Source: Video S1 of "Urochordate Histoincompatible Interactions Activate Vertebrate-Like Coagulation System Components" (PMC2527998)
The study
The authors work on the colonial ascidian Botryllus schlosseri, a marine urochordate whose colonies can reject each other on contact. They ask whether components like those of vertebrate blood clotting take part in this rejection. In a separate test, they add the anticoagulant heparin to the seawater at high dose and count heartbeats in living, actively filtering colonies.

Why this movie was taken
It is the untreated reference for the heartbeat test; a companion movie shows the same heart after heparin. It is a colour light-microscope view of a living colony in a single panel, with no fluorescent marker described, so colours are those of the tissue and lighting. The companion caption places the heart that was counted in the centre of the view. The clip covers about 10 s; no clock or scale bar is visible in the first and last frames. The file number points to the untreated colony, but the caption lists a different file format (MPG, not MOV), so a small doubt remains.

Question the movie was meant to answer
How often and how regularly does the heart beat over about 10 s in this colony?

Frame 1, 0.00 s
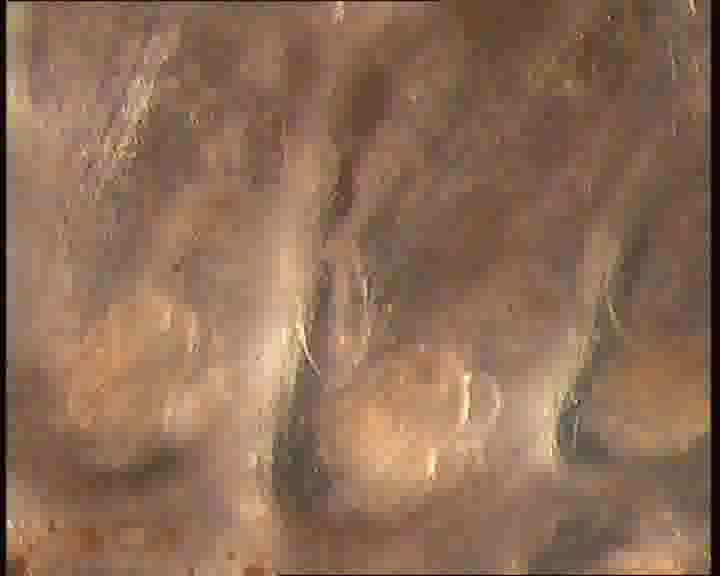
A Botryllus colony consists of genetically identical zooids embedded in a shared tunic and joined by a common blood system, and several neighbouring zooids lie side by side here. The pale bands and darker grooves probably mark body walls and the gaps between zooids, while the rounded, warm-toned bodies near their lower ends are probably gut, most likely stomach, although developing buds are possible. The central, narrow translucent sac, edged by thin refractile lines beside one of these bodies, is the best candidate for the heart, which the companion caption places mid-view.

In ascidians generally, the heart is a valveless tube of a single muscular layer folded inside a pericardium. Pacemaker activity at either end sends a wave of contraction along it, pushing blood and its cells through open channels, and the direction reverses every few minutes or less. Botryllus colonies also have contractile vessel ampullae that help move blood.

This presumably untreated colony sets the normal rhythm against which high-dose heparin will be compared, testing whether the anticoagulant upsets basic physiology. The zooids look intact, and the sac appears open and elongated, possibly relaxed or filling, but one still frame cannot establish beat phase, rate or flow direction.

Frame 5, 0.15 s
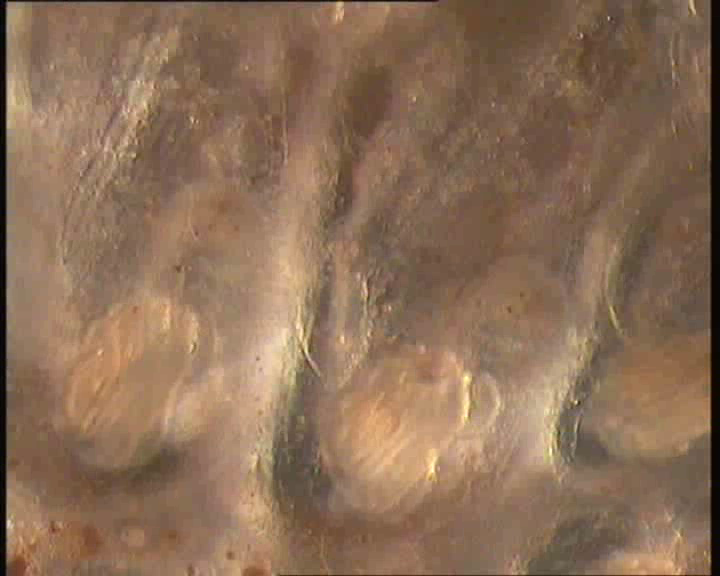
The zooids hold their positions over this 0.15 s, and no contraction can be securely identified. Fine texture emerges across the whole field at once as the video's compression clears, so the apparent roughening of the candidate heart's outer edge cannot be read as muscle shortening; its length and width stay about the same. In colonial ascidians generally, a heartbeat takes on the order of a second, so an interval this short could fall within one phase of a beat without showing a complete wave.

The clearer view strengthens the identification of the rounded bodies as stomachs rather than buds: their walls now show parallel oblique stripes, matching the longitudinal folds of a *Botryllus* stomach. Those folds enlarge the epithelial surface for secreting enzymes and absorbing food. The heart probably lies beside this gut, consistent with the narrow central sac, but only rhythmic movement would confirm that identity.

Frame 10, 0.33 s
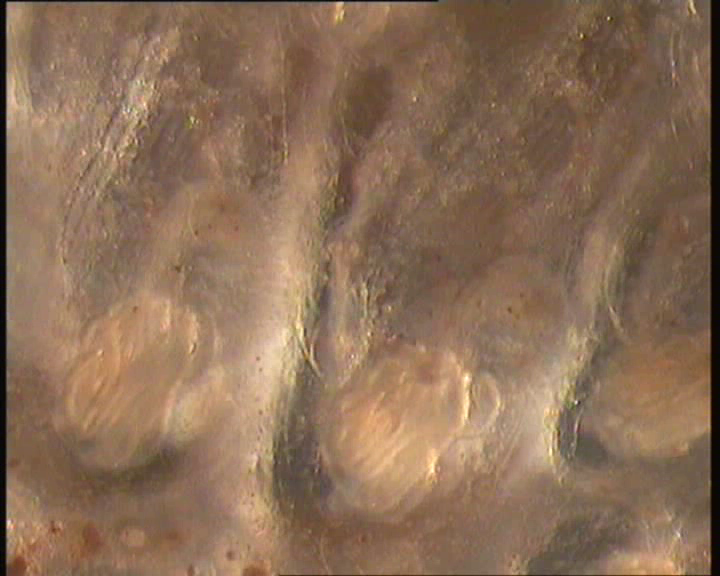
The heart gives its first sign of a beat: part of its muscular wall is being pulled inward while the sac around it keeps its outline. On the outer side, toward the stomach half, the refractile margin splits, and its inner line moves away from a fixed outer line by roughly a seventh of the sac's width. On the side facing the zooid's interior, a little farther from the stomach, the clear margin turns pale and crumpled at about the same time. The adjacent stomach and its folds keep their places, so whole-zooid movement or a focus shift is unlikely. The movie updates in steps here, so these changes can be timed only to within about 0.1 s.

The moving line is probably the myocardium, and the fixed one the pericardium or adjoining body wall. The two sides change at different levels, as expected of an oblique constriction; the *Botryllus* heart is known to contract in a helical manner (PMC2753633). The tube is not yet seen to close, and from this single step the direction of the wave and the beat rate remain open.

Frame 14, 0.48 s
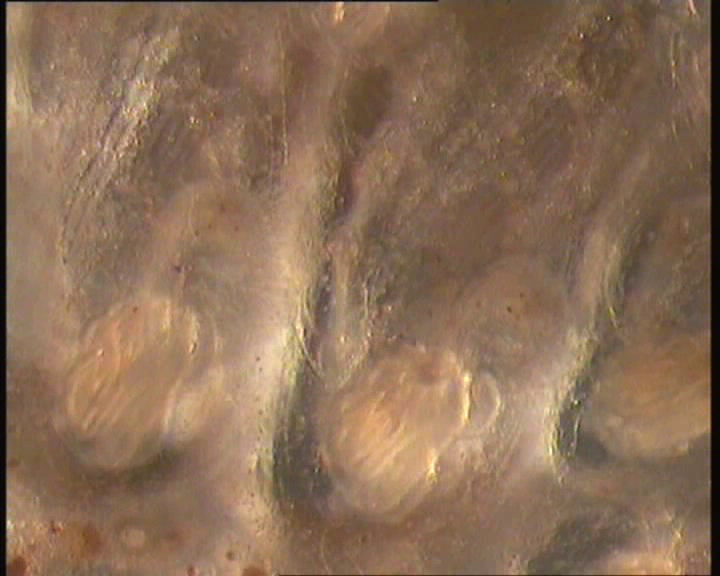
The constriction is moving toward the stomach end of the heart, and the stretch it has left is reopening. By 0.48 s the wall near the stomach has begun to pull in from the outer margin, while farther up the tube the pale, crumpled patch facing the zooid's interior has cleared and the wall on the outer side is back near its resting line. Contraction in one stretch with relaxation behind it is what a peristaltic wave should produce. This points to a wave running toward the stomach, though so short a piece is only a first indication. The heart appears frozen from about 0.33 to 0.40 s because the movie repeats frames there, so this is not a pause in the beat.

The neighbouring stomach shows no clear peristalsis: its folds hold their shape, as does the small translucent lobe on its flank, probably the pyloric caecum, a blind pouch of the gut. This stillness argues against a whole-body squeeze and leaves the heart as the likeliest source of the local movement.

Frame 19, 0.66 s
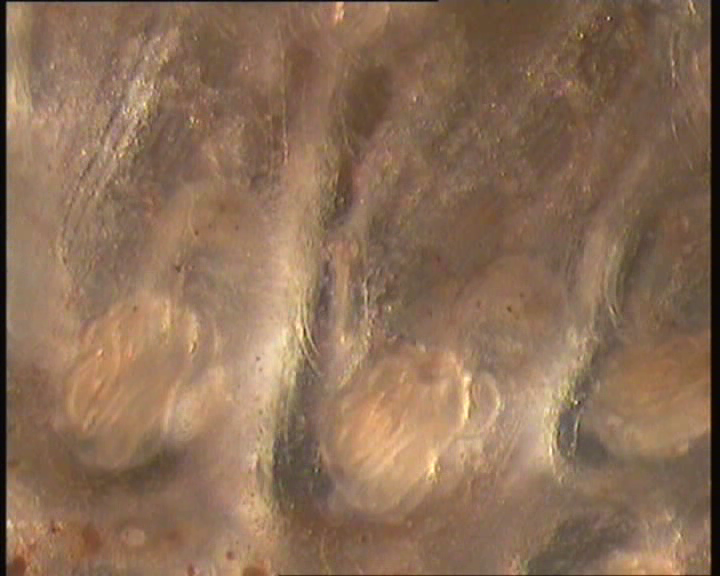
A wave of contraction is finishing at the stomach end of the heart while the middle of the tube refills behind it. Between 0.48 and 0.66 s the wall near the stomach sweeps inward from the outer margin almost to the central strand, a local narrowing large enough to push blood ahead of it, although no blood cells can be followed. Over the same time, the middle of the strand becomes slim and distinct between dark, clear margins. Because the wall crosses such a clear space when it contracts, those margins are probably the open lumen, and their return marks relaxation rather than contraction.

The strand itself stays in place. It is probably the raphe, the seam that joins myocardium to pericardium along the *Botryllus* heart (PMC2753633), or tissue seen through the tube. At the end away from the stomach a small rounded knot sharpens, perhaps as the next contraction starts there. The outer edge of the sac, the stomach and the nearby pigment cells barely move, so this is local heart movement. The wave runs toward the stomach, but one passage cannot give a rate.

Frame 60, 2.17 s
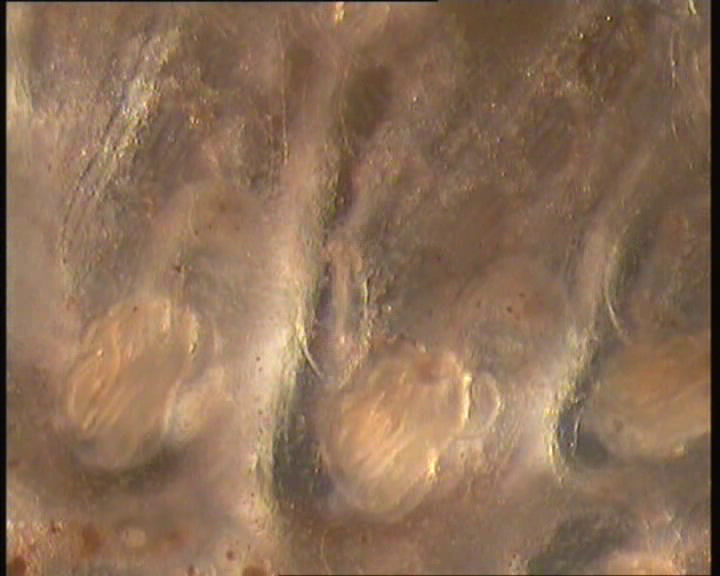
The heart is beating repeatedly, each beat a constriction that travels from the end away from the stomach toward it. One wave crosses the middle of the tube at about 0.94 s and another at about 1.59 s, each reaching the stomach end some 0.2-0.3 s later; a third is well on its way by 2.17 s. The central strand turns pale and diffuse where the constriction passes, as near the stomach around 1.69-1.84 s, then stands out again once the tube reopens. The *Botryllus* heart lies between the rear of the endostyle and the stomach (PMC2753633), so these waves probably start at the endostyle end.

The cycle takes about 0.66 s, or roughly 90 beats per minute, though so few beats say little about regularity. The stomach, pyloric caecum and neighbouring pigment cells stay in place.

Hearts in the zooids on either side are beating too, each beside its own stomach and at a similar pace, but out of step with this one. That argues for a separate pacemaker in each zooid rather than one signal through the shared circulation.

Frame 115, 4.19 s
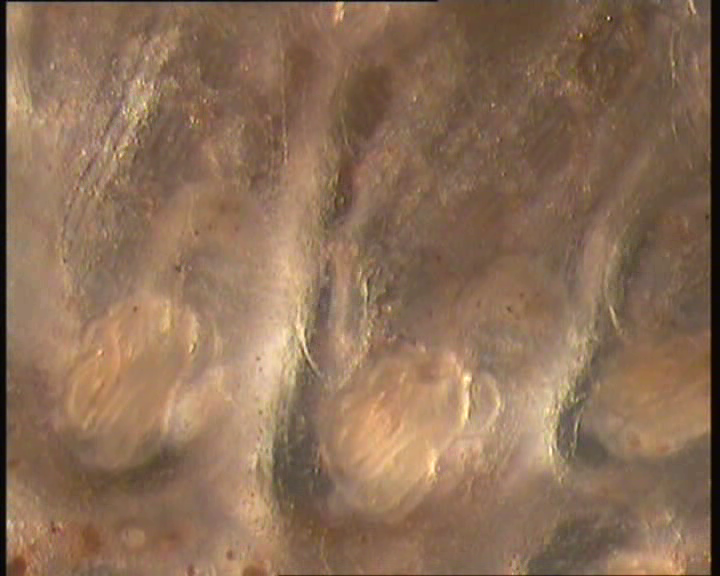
The heart keeps beating with no lasting change in form. Three more contraction waves cross the middle of the tube, at about 2.25, 2.89 and 3.55 s, and a fourth is there at 4.19 s, so the beats are about 0.65 s apart, just over 90 per minute. Four evenly timed waves point to a steady pacemaker.

Each wave still runs toward the stomach. In the third, the stretch nearest the stomach blurs around 3.68-3.79 s while the far stretch, already relaxed, stays distinct; the strand is clear along most of its length by about 4.04 s, then pales at mid-tube at 4.19 s as the next constriction arrives. The uneven blurring is therefore the passing constriction itself, with the tube open ahead of it and refilling behind. Blood is probably driven toward the stomach during this phase, though its cells are not resolved.

The unchanged stomach and nearby pigment cells show that this rhythm belongs to the heart rather than to whole-body movement.

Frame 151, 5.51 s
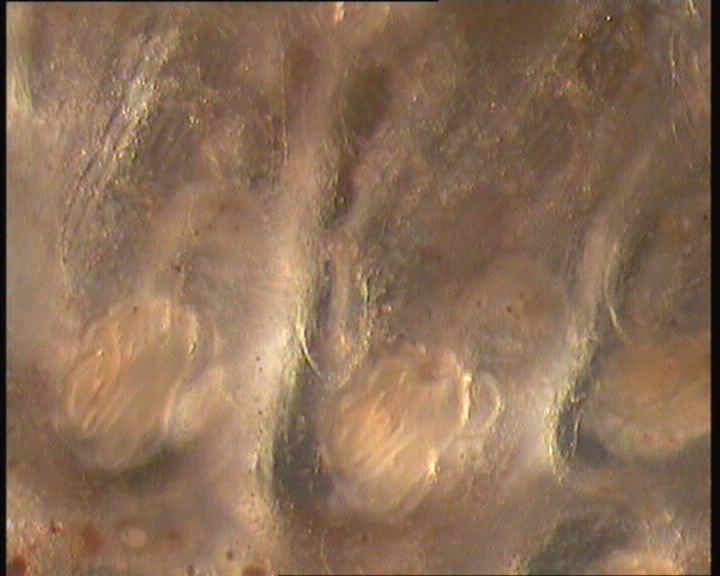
The heart keeps its rhythm and its direction of pumping. Two beats pass between 4.19 and 5.51 s: waves are at mid-tube at about 4.20 and 4.86 s, and the next has just arrived there at 5.51 s, again about 0.66 s apart and again running toward the stomach. In the second beat the strand turns diffuse in its stomach half at about 5.00 s, as the constriction passes, and is slim again by 5.26-5.44 s.

The refractile lines on the heart's outer side separate as this wave reaches the stomach end, stand apart around 5.11-5.26 s, and come together by 5.44 s. The outer line stays fixed, as expected of the pericardium or neighbouring body wall. The inner line is probably the myocardium, which is pulled inward during contraction and returns to the margin as the tube refills. The sac's outline therefore stays almost still while the muscular tube inside it narrows deeply. The stomach remains still.

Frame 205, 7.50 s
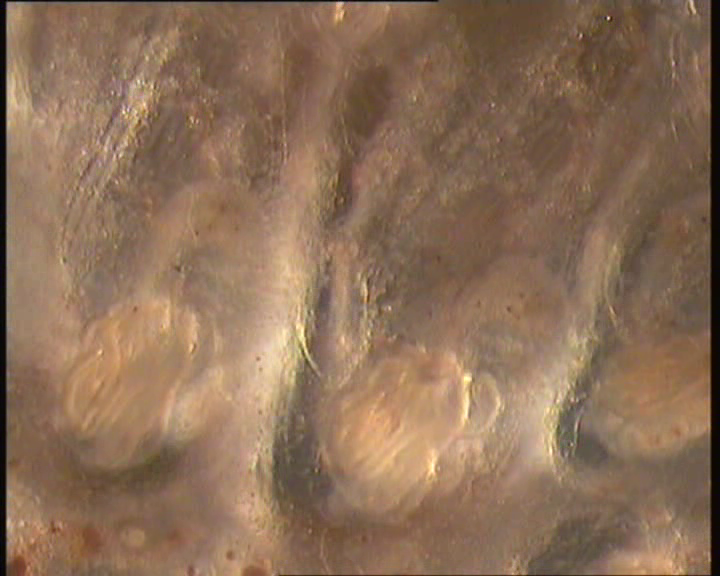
The heart is holding a steady pace, with no lasting change in its form or the tissue around it. Contraction waves are at mid-tube at about 5.52, 6.19 and 6.87 s, and the next arrives there at 7.50 s as the strand softens again. The spacing is 0.65-0.68 s, about 90 per minute, with no dropped beat.

In the beat that begins near 6.7 s, the strand is pale and diffuse toward its stomach end around 6.91-6.99 s and slimmer by about 7.10-7.24 s. On the outer side the wall starts to leave the fixed margin at about 6.91 s, sweeps inward near the stomach, then reappears and is back against the margin by 7.43 s. Each stretch of tube thus closes and refills within one cycle, the stomach end later than the middle.

All the waves still run toward the stomach. The absence of a reversal is expected in so short a clip: tunicate hearts typically change direction every one to three minutes (PMC5160921). The stomach stays still, arguing against a body squeeze.

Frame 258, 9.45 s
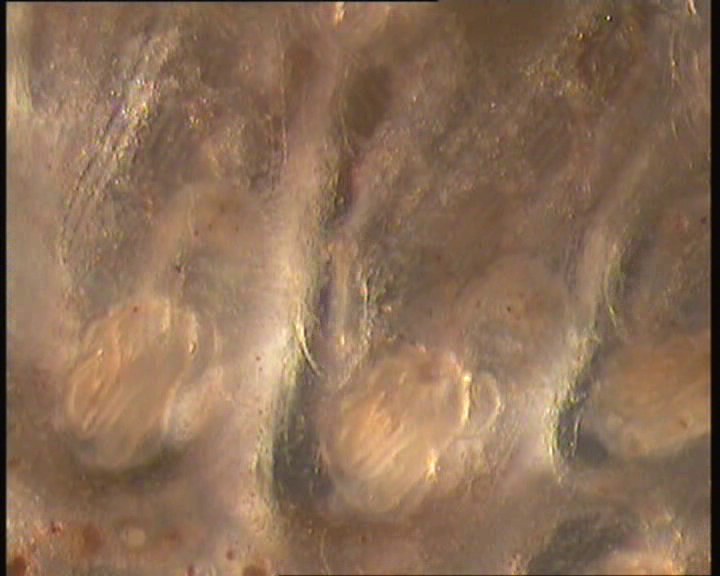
The heart is still beating at the same pace near the end of the clip, and neither it nor the surrounding tissue has lastingly changed. Waves are at mid-tube at about 7.52, 8.17 and 8.81 s, and another is arriving there at 9.45 s, so all the beats here are 0.64-0.67 s apart.

In the wave that passes mid-tube at 8.81 s, the strand pales and blurs progressively toward the stomach around 8.86-9.04 s, then slims between dark clear margins by about 9.19-9.26 s as the tube refills. On the outer side, the myocardial line stands away from the fixed margin around 8.97-9.26 s and returns by 9.38-9.45 s, once again after the constriction has run off the stomach end.

The waves keep the same direction, from the far end toward the stomach. A single pacemaker region at or beyond the far end of the visible tube is the simplest explanation. About 15 beats in 10 s is the baseline for the heparin comparison.

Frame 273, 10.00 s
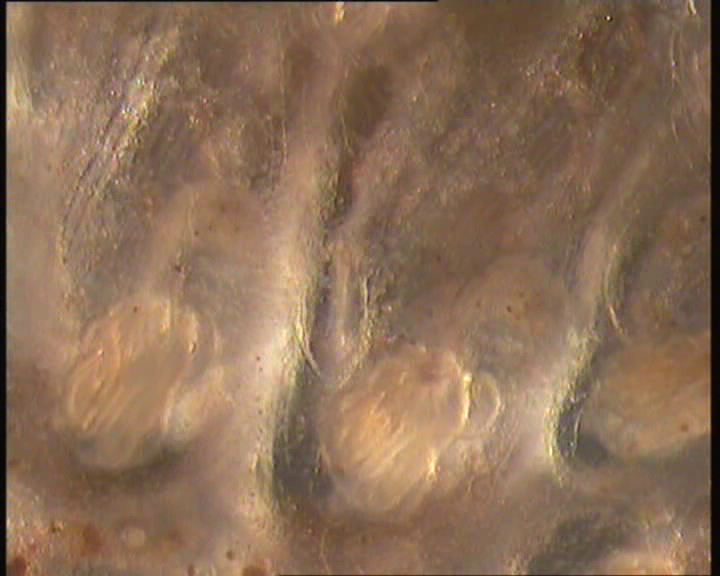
The heart sends one more contraction wave along the tube at its established pace, and the next is already starting. The constriction passes the middle at about 9.48 s and the strand's stomach half at 9.56-9.63 s, where it turns pale and diffuse. It is near the stomach end by about 9.73-9.81 s, while the middle slims again between clear margins. By 10.00 s the wall on the outer side has nearly returned to the fixed margin, and the far end has begun to change as the next wave sets off.

Counting every wave at mid-tube gives 15 in the clip, at a mean interval of 0.66 s, or about 91 per minute. The fourteen that can be timed precisely differ from beat to beat by only about 0.01 s, less than one frame, so the pacemaker is very regular over this short span.

The neighbouring hearts beat just as steadily but at slightly different rates, about 89 and 94 per minute, so the three drift past one another. Each zooid therefore probably paces its own heart. The stomach and pigment cells stay still. No reversal occurs. This baseline gives rate, regularity and wave direction, but not blood output.

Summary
The heart is a contractile tube beside the stomach, and it pumps by peristalsis: each contraction starts toward the end away from the stomach and sweeps along the thin muscle layer toward it, probably pushing blood ahead of it. Beating is under way from the start. One wave is already crossing in the first 0.5 s and 14 more pass mid-tube, with a further one just entering at 10.00 s. Every wave runs the same way and takes about 0.7 s to cover the visible heart, of which about 0.5 s is spent along the clear central strand. Blood flow is only inferred, since no blood cells were tracked.

Near the stomach the wall can be followed directly. In each beat it leaves a fixed outer margin, sweeps almost to the central strand in about 0.3 s, and returns as the tube refills. The strand pales where the constriction passes and slims when the tube is open again. It is probably the raphe, where myocardium and pericardium join. The heart keeps the same form throughout while the stomach stays still, so the movement is the heart's own. Hearts in the two neighbouring zooids also beat throughout, with waves toward their own stomachs.

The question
The heart beats about 15 times in 10 s. Thirteen intervals between about 0.9 and 9.5 s average 0.66 s, or roughly 91 per minute, and vary by only about 0.01 s. There is no pause, dropped beat or reversal, so the movie answers rate and regularity clearly for this heart. The companion movie after heparin shows eight beats in the same time, about 1.1 s apart, so the faster rhythm here fits the untreated label. One heart filmed once for 10 s before and after treatment cannot by itself separate a heparin effect from ordinary variation.

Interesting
First, the direction can reverse. All waves here run toward the stomach, but in the companion movie those in the same heart run away from it. The *Botryllus* heart is known to contract reversibly and helically (PMC2753633), and tunicate hearts typically reverse every one to three minutes (PMC5160921). The two clips may therefore catch different pumping phases, and part of the rate difference could belong to the phase rather than to heparin; that is a guess. Recordings of several minutes, with beats counted separately in each direction, would test it.

Second, the neighbouring hearts are steady but not synchronised: about 89, 91 and 94 beats per minute. Although the zooids share one circulation, each probably has its own pacemaker. Confidence is high for the different rates, moderate for the cause. Long recordings of many zooids would show whether hearts ever lock together or reverse together.

Third, a new wave appears at the far end while the previous one is still finishing near the stomach. In another ascidian, *Corella*, this overlap means the valveless tube is never fully open (PMC5160921), and it could limit backflow here too. The wave also seems to slow by about a quarter toward the stomach. Conduction may be slower there, or the tube may curve out of the imaging plane. Confidence is low to moderate; calcium or voltage imaging with three-dimensional views would separate these.

